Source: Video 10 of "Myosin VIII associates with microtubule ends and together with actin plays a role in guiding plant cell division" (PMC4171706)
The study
The authors use genetics and live imaging in the moss Physcomitrella patens, and in tobacco BY-2 cells, to ask whether actin and its class VIII myosin motors have a part in plant cell division. A dividing plant cell builds a new wall, the cell plate, using the phragmoplast, a microtubule-based structure that directs vesicles to the plate and expands towards the parental wall.

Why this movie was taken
It shows division in a living moss cell of the line Δmyo8ABCDE, in which all five class VIII myosin genes are disrupted. Companion movies show wild type and wild type treated with latrunculin B, which depolymerises actin. The genotype is not printed in the frames; it comes from the caption and file number. Left: GFP-tubulin (microtubules). Middle: FM4-64, a dye that labels membrane, including membrane added to the cell plate. Right: merge, tubulin green, FM4-64 red. Single focal plane, scanning confocal. Printed clock 0 to 3054 s, about 8 s per distinct frame if evenly spaced. Scale bar 5 µm.

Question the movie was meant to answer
In a cell without class VIII myosins, how do the microtubules behave and how is new membrane laid down during division?

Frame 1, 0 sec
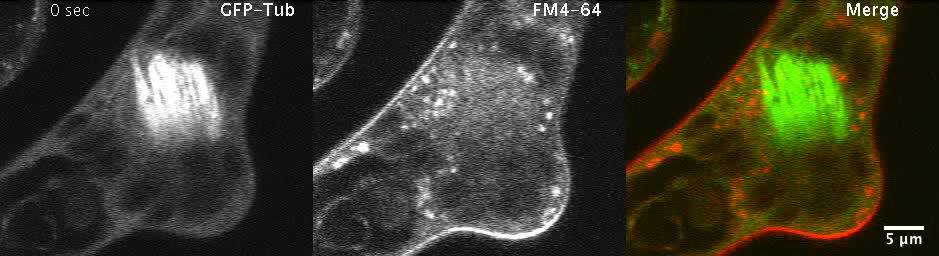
This dividing moss cell must build a wall between two daughters. Normally the spindle separates the chromosomes, then the leftover and newly made microtubules form a phragmoplast, two opposed sets with their plus ends near the midplane. Vesicles travel along them to the midplane and fuse into a cell plate, and the array expands outward until the plate joins the parental wall. Class VIII myosins move on actin, so their loss tests whether an actin-based system helps organise the phragmoplast, deliver membrane or steer the plate to its attachment site.

At the start the cell is still in mitosis or only just leaving it: GFP-tubulin lies in dense, roughly parallel bundles about 10 µm long, with no clear gap across the middle. This is probably a spindle, or one turning into an early phragmoplast; without a chromosome marker the stage stays uncertain. The end toward the bulge is fainter, perhaps because it tilts out of the focal plane.

No plate has formed, since FM4-64 shows no line across the array. The dye marks the plasma membrane and puncta, probably endosomes, which surround the array but are mostly kept out of it. So a compact, aligned bipolar-looking array can assemble without these five myosins.

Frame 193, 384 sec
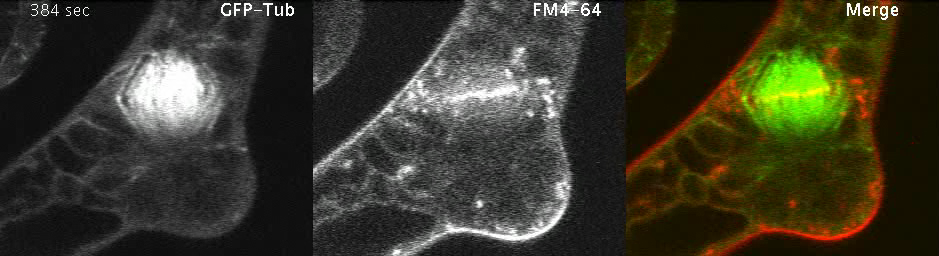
The cell has moved into cytokinesis and laid down the first part of its cell plate. The microtubule array first narrows, until about 258 s, then broadens by 318 s into a barrel about 12 µm wide at 384 s, flanked by bowed outer bundles. This supports the earlier guess of a late spindle becoming a phragmoplast, probably as new microtubules are added at its edges. Meanwhile its axis swings by about 15–20°: the division plane, which first leaned toward the bulge at its oblique-wall end, lies nearly square across the cell by about 320 s. So orientation was already changing before any plate existed.

Membrane follows the microtubules: FM4-64 gathers as a diffuse, patchy band in the midzone at 258–318 s, then sharpens by 384 s into a slightly tilted line about 9 µm long. Its appearance across most of the array within about a minute suggests that vesicles collected over the whole midzone and fused nearly together, rather than spreading from one point.

Class VIII myosins are therefore not essential for building a phragmoplast or starting the plate; the likely carriers are microtubule-based. The plate still ends short of the parental walls, so its guidance remains untested.

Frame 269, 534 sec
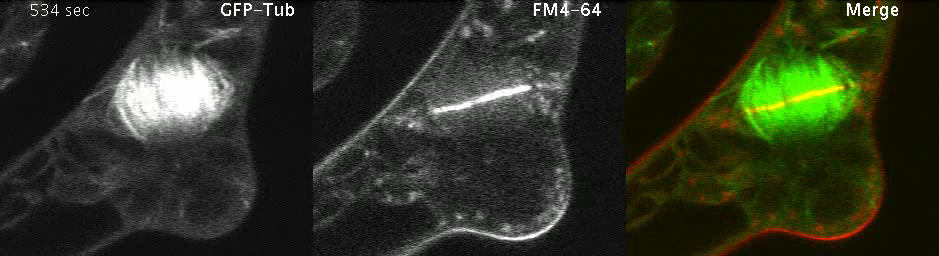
The cell plate is now growing outward at its edges as the phragmoplast widens around it. The FM4-64 line lengthens from about 9 to 12 µm in 150 s, roughly 0.5 µm/min or a little more at each end, and becomes straighter and more continuous. This fits vesicles fusing at the margins while the earlier patchy membrane consolidates.

The microtubule barrel broadens to about 14 µm while its pole-to-pole length changes little, and bowed bundles stay just outside both plate edges. New microtubules are probably being added there. The array is not yet a ring, because its centre remains filled with tubulin.

The plate and array also tilt together, by about 8°, mainly as the edge nearer the long oblique wall shifts toward the bulge. This turns the division plane back toward the tilt the spindle had at the start. Loss of guidance could cause it, but so could normal reorientation in this cell's shape. Microtubule strands near the edges reach toward the cortex, making one edge pointed at 510 s before it blunts, so no lasting attachment is shown. Early expansion evidently does not require class VIII myosins; both plate ends remain several micrometres from the parental walls.

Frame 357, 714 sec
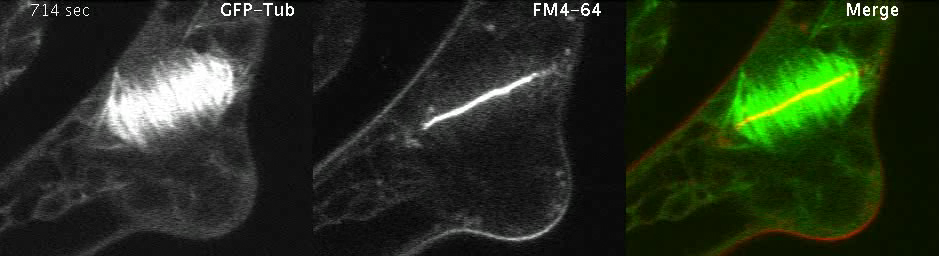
The cell keeps widening its plate while the whole division apparatus rotates. The FM4-64 line grows from about 12 to 15 µm, still roughly 0.5 µm/min per end, and tubulin extends past both tips, so vesicles probably keep fusing at margins where microtubules are being added.

The phragmoplast also shortens from pole to pole as it widens, and its outer faces fray into comb-like bundles on both sides of the plate. Probably the ends far from the plate are losing polymer. Its centre stays filled, so clearing into a ring has not begun.

Plate and array turn a further 10° or so, gradually rather than in a jump. The end near the oblique wall moves toward the bulge while the other moves away, so this is a pivot rather than one-sided growth. Unequal pull from strands linking the edges to the cortex could cause it, as could cytoplasmic movement or normal reorientation. Expansion persists without class VIII myosins, but orientation is not yet fixed and neither end has attached.

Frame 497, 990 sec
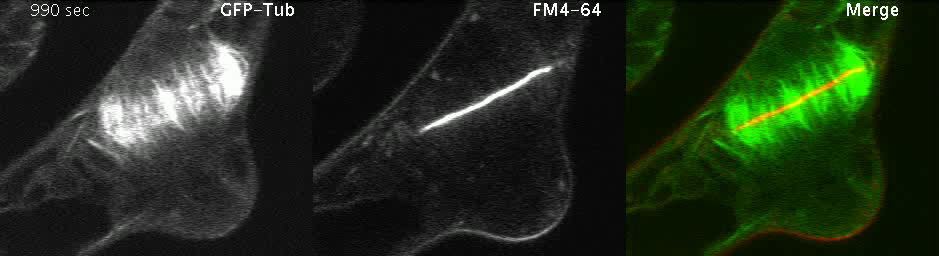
The phragmoplast is now starting to clear from its middle while keeping microtubules at its edges. From about 852 s the once solid interior breaks into separate bundles with dim gaps, although one dense central bundle persists. This is probably depolymerisation behind the growing front, where the plate has already formed: FM4-64 stays continuous across the thinning region, so the membrane no longer depends on a dense array. As the interior opens, from about 900 s, the plate stops being quite straight and bends by 6–7° close to that central bundle.

Expansion has become slower and lopsided. The plate lengthens by about 2 µm, almost entirely at the end away from the oblique wall, which now lies about 2.5 µm from the opposite wall. Tubulin is densest there, in a crescent around the tip, consistent with local vesicle delivery. The other end barely advances, although FM4-64 puncta are scattered between it and the oblique wall, so membrane is nearby but not joining the plate. Straight microtubule bundles appear in that gap by 948–990 s; whether they guide the tip is unclear.

The earlier pivot has nearly stopped. Neither end has attached, so without class VIII myosins the phragmoplast can begin clearing centrally, but final guidance remains untested.

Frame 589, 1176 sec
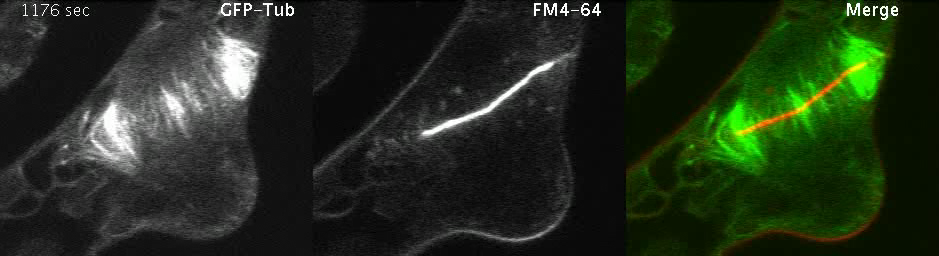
The phragmoplast is finishing its reorganisation into a peripheral array, probably a ring seen in section. The interior bundles keep thinning, leaving dense tubulin at the two plate edges and one shrinking central cluster. Microtubules are probably lost over finished plate and kept where membrane is still being added.

The plate's slight bend beside the central cluster doubles, from about 7° to 14°, and its middle now bows about 1 µm toward the bulge. Losing its flanking microtubules may leave the young membrane sheet easy to deform, although uneven cytoplasmic forces could also bend it.

The bright FM4-64 line lengthens by only about 1 µm, at the leading end. There a faint extension now reaches toward the nearby wall, where tubulin abuts the cortex; this may be the first contact, but not yet a secure junction. The other tip stays stalled while its microtubules fan toward the oblique wall. FM4-64 puncta remain scattered in the gap ahead of it without joining into plate, so fusion or alignment may be limiting there rather than membrane supply. Vacuole-like compartments also lie beyond the tip and might obstruct it. So loss of class VIII myosins does not block central clearing, but straightness and guidance may be affected.

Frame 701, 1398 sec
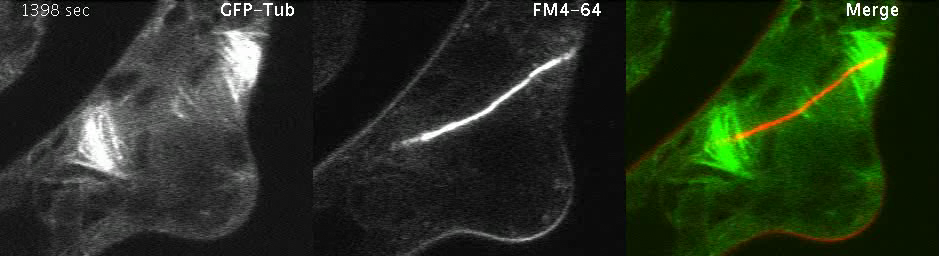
The stalled side of the plate is growing again, while the leading side probably reaches its parental wall. Near the oblique wall, the FM4-64 puncta that had been scattered in the gap line up just ahead of the old tip from about 1200–1240 s. By 1290 s a faint, patchy extension of 2–3 µm has formed there, then changes more in continuity than length. This suggests vesicles arriving ahead of the mature plate, then fusing. The surrounding microtubules change from a fanned crescent to compact, roughly parallel bundles and shift outward with the tip, so membrane may join the plate better once the array is organised. The vacuole-like compartments beyond it become less distinct, so the earlier obstruction idea remains possible.

At the other end, the once faint extension brightens until it meets the plasma membrane by about 1350–1398 s. Dense tubulin persists there, so fusion may be incomplete.

The central cluster dwindles to a few faint strands, and dark, probably vacuolar compartments enter cytoplasm near the cleared plate. The plate's bend stays at about 15°, so it is not straightened. Without class VIII myosins a plate can evidently reach one wall; the other tip remains several micrometres short.

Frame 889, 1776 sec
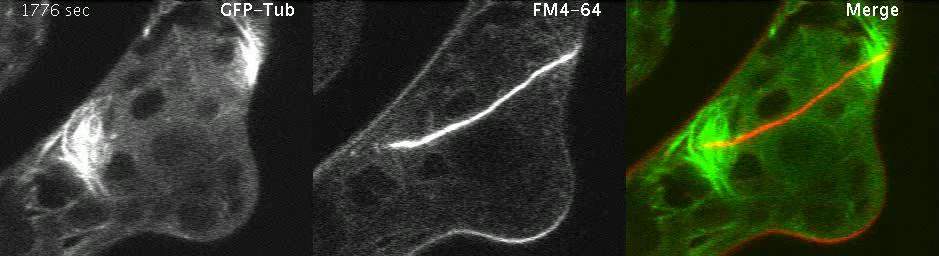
The cell is now dividing at very different paces on its two sides. At the attached side, the dense tubulin shrinks to a narrow band against the cortex, while FM4-64 stays continuous with the parental membrane. This fits a nearly finished junction whose microtubules are being dismantled. The last central bundles are gone by about 1464 s.

On the lagging side, the faint extension first fills in, probably through vesicle fusion. The bright tip then pauses until about 1590 s and creeps only about 1 µm further. From about 1600 s a row of separate FM4-64 puncta stands ahead of it, one close to the oblique wall at 1740 s, so membrane is being laid down patchily rather than as a smooth front. The newest segment bends away from the main plate axis, toward a more perpendicular meeting with that wall. Microtubules meanwhile spread into nested arcs bowing toward the wall, the outermost close to the cortex. They could be steering growth, but no FM4-64 junction has formed.

Round tubulin-poor areas, probably the reforming nuclei, now lie in both daughters; the one in the bulge daughter gains a clear outline by about 1720 s. Vacuole-like compartments enlarge mostly beside the array rather than in the tip's path, weakening the obstruction idea. Without class VIII myosins expansion continues, but late and along a bent course.

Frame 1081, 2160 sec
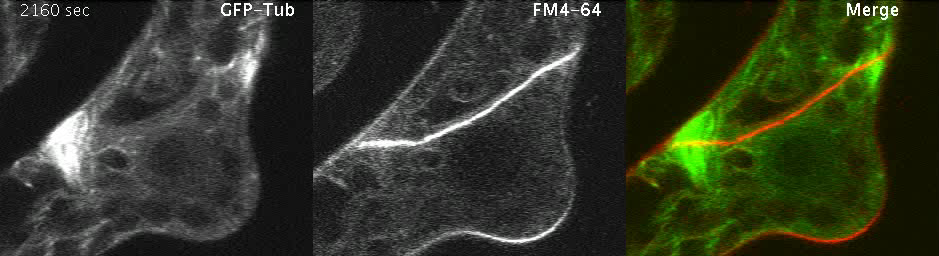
The cell is bringing the lagging side of its plate to the oblique wall, about 13 minutes after the other side made contact. Microtubules arrive first: the nested arcs draw together into a dense wedge whose outer face lies along the cortex by about 1968–2034 s, while tubulin on its inner side is lost. The array is probably adding microtubules ahead and dismantling them over finished plate.

Membrane follows in steps. The FM4-64 tip advances until about 1902 s, then makes little net progress until about 2034 s. During that pause a separate FM4-64 patch gathers at the cortex across the gap, and tip and patch join between about 2088 and 2160 s, when the line appears to touch the plasma membrane, some 3 µm further in all. So the last gap probably fills from both sides, by vesicles collecting where the wedge meets the cortex. Dense tubulin remains there, so fusion may be incomplete.

The bend persists as a kink between old plate and new segment, making the meeting less acute but still oblique. At the attached side, tubulin dwindles to a small patch. Class VIII myosins are thus dispensable for reaching both walls; the late, kinked approach fits weakened guidance, but one mutant cell cannot prove it.

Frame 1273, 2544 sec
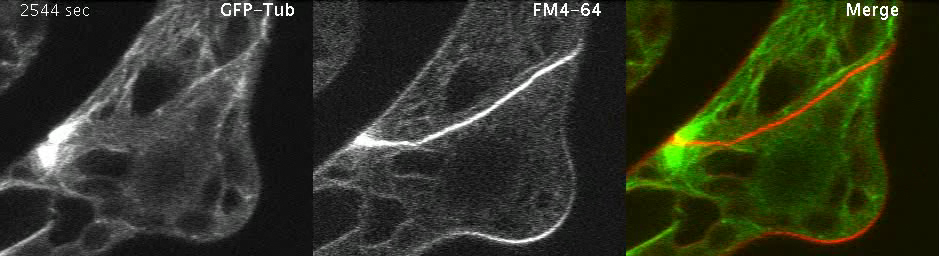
The cell is finishing cytokinesis and returning to an interphase organisation. At the late-arriving edge, the phragmoplast is being dismantled: from about 2340 s its dense wedge shrinks steadily, from about 30 to 16 µm² in section by 2544 s. It thins from the plate side toward the oblique wall, from about 5 to 3 µm, but stays 7–8 µm long beside that wall, so the microtubules nearest the junction are lost last. The FM4-64 line stays continuous to the wall, supporting the contact, though the remaining tubulin suggests that sealing is incomplete. At the earlier junction, the last dense tubulin fades by about 2418 s.

As this happens, long microtubule strands multiply through the cytoplasm and beside the plate in the daughter away from the bulge, probably from new interphase assembly using freed tubulin. Vacuole-like compartments enlarge in both daughters, and in the bulge daughter the round tubulin-poor nucleus becomes clearer.

The kink stays where it was, so the plate is not straightened after contact. Losing class VIII myosins therefore does not prevent phragmoplast disassembly; the lasting mark here is the bent path, whose cause this movie cannot settle alone.

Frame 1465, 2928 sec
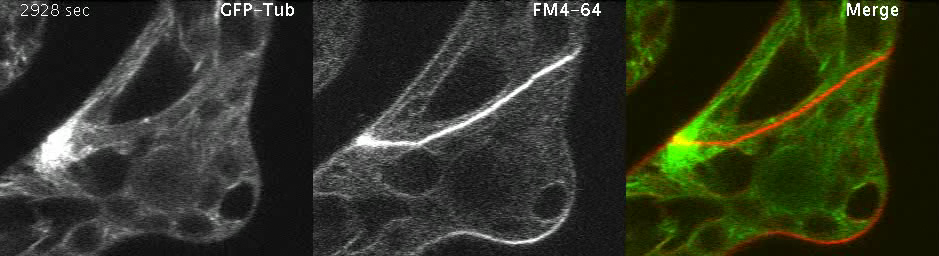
The daughters are now mainly rebuilding their interphase interiors, while the late junction finishes slowly. In the daughter away from the bulge, a probable vacuole grows from about 7 to 12 µm long and roughly doubles its sectional area, fastest after about 2820 s, confining cytoplasm to thin layers beside the plate and oblique wall. Another rounds up and enlarges in the bulge. Faint FM4-64 outlines around several compartments support a vacuolar identity, as the internalised dye passes through endosomes to vacuole membranes in other plant cells (PMC2490694). Water uptake or vacuole fusion could drive this growth.

Microtubules along the oblique wall become straighter and more parallel by 2862–2928 s, probably an interphase array. Yet the dense tubulin at the late junction does not keep shrinking: it holds at about 15 µm² until about 2820 s, then spreads to nearly 20 µm² and looks looser and more fibrous, with strands fanning from it. So dismantling has halted. What remains could be lingering phragmoplast or new microtubule nucleation.

FM4-64 stays continuous to both walls and the kink is unchanged. Without class VIII myosins, the cell thus completes its partition along a bent course, though final sealing is unproven.

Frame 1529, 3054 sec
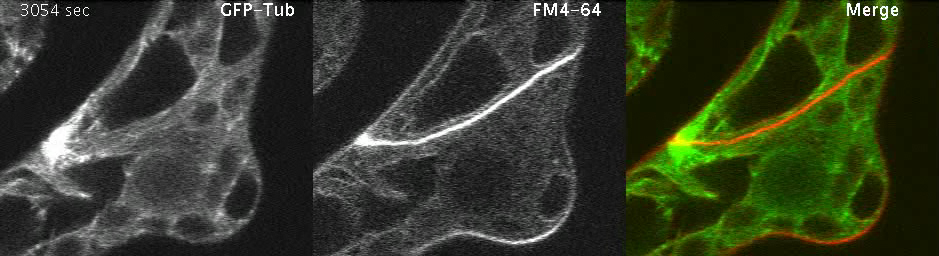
The daughters continue rebuilding their interiors while the late junction still holds microtubules. In the daughter away from the bulge, the probable vacuole keeps expanding, to about 13 µm long. In the bulge daughter, the one beside the nucleus changes from round to angular and presses close against it. The nucleus stands out more clearly by 3036 s, with tubulin along its edge, probably in the thin cytoplasm squeezed between the two compartments. Fine microtubules also align between nucleus and plate, roughly parallel to the plate, which fits interphase reassembly.

At the late junction the dense tubulin neither spreads much further nor clears: its bright core shrinks slightly, while the patch as a whole stays near 20 µm² with strands fanning from it. A bundle from it along the vacuole edge brightens to about 2990 s and, though slightly dimmer, is still there at the end. This could be new cytoplasmic microtubules growing from the junction or leftover phragmoplast; two minutes do not decide.

FM4-64 stays continuous to both walls, and the bend keeps its angle. Without class VIII myosins, microtubules still build, expand and largely dismantle a phragmoplast, and membrane still forms a complete-looking partition. Whether its bent, uneven course reflects lost guidance cannot be decided from this cell alone.

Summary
A dividing plant cell builds its new wall from the midplane outward. Phragmoplast microtubules guide vesicles to the plate, and the array shifts outward as the plate grows. At 0 s this moss cell had a compact, probably spindle-stage array and no plate; its axis then swung by 15–20°. By 384 s a barrel-shaped phragmoplast flanked a 9 µm FM4-64 line, which reached about 15 µm by 714 s as plate and array pivoted back together by about 17°. From about 852 s microtubules thinned over the older plate and stayed at its edges, while the membrane remained continuous but began to bend.

Growth then became uneven. One end met its parental wall by about 1350–1398 s. The other stalled with FM4-64 puncta scattered ahead of it, resumed in steps along a bent course, and appeared to touch the oblique wall by 2160 s. Later, tubulin faded at the first junction, vacuole-like compartments enlarged, and probable interphase microtubules appeared. At 3054 s a continuous plate separated the daughters, with dense tubulin still at the late junction.

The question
This movie answers the descriptive question clearly for this cell and focal plane. Without class VIII myosins, microtubules still form a phragmoplast, expand, clear centrally and largely disassemble (0, 714, 1398 and 3054 s). Membrane first gathers across the midzone (258–384 s), then is added at the edges, but not uniformly: at the lagging side separate puncta and patches form ahead of the tip and join it later (1200–1290, 1600–1740 and 1968–2160 s).

Whether these myosins guide the phragmoplast is answered only partly. In the companion wild-type cell the plate stays within 0.3 µm of straight and its ends meet the walls about 2 minutes apart, against about 13 here. The companion latrunculin-treated wild-type plate also bends, by about 1 µm, with puncta ahead of one tip. This fits actin and class VIII myosins acting together in guidance. Early growth is not slow (about 1 µm/min in length), so the long duration partly reflects a longer path. But each condition is one cell, the wild-type cell is only about 13 µm wide, and nothing marks actin or the expected attachment site. In tobacco BY-2 cells, disrupting actin also delays plate expansion without preventing plate formation (PMC2490694).

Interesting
1. The two junctions clear differently. Each held about 27 µm² of dense tubulin at contact; about 15 minutes later the early one had only a few µm², while the late one had fallen to 15 and risen to about 20 µm². So contact alone does not set the pace; the late junction may be incompletely sealed or nucleating new microtubules. Sure of the difference, unsure of the cause. Test: delay one edge by laser ablation in wild type and mutant, and image a microtubule plus-end marker at both junctions.

2. The lagging tip turned as microtubule arcs bowed toward the cortex (about 1590–2160 s), meeting the oblique wall at nearly 40° instead of the 15° its old course would have given. Some guidance may survive without these myosins, or cell shape may steer the tip. Sure of the turn, unsure of the cause. Test: cut the arcs, and compare cells of different shapes.

3. The plate first bent near the last central bundles just as the interior began to clear (from about 900 s), and the bend doubled from 7° to 14° between 990 and 1180 s. Flanking microtubules may brace young membrane. This is a guess, since cytoplasmic forces could also bend it, and the wild-type plate cleared without bending. Test: depolymerise microtubules locally over straight plates, in 3D, and image callose to track plate maturation.

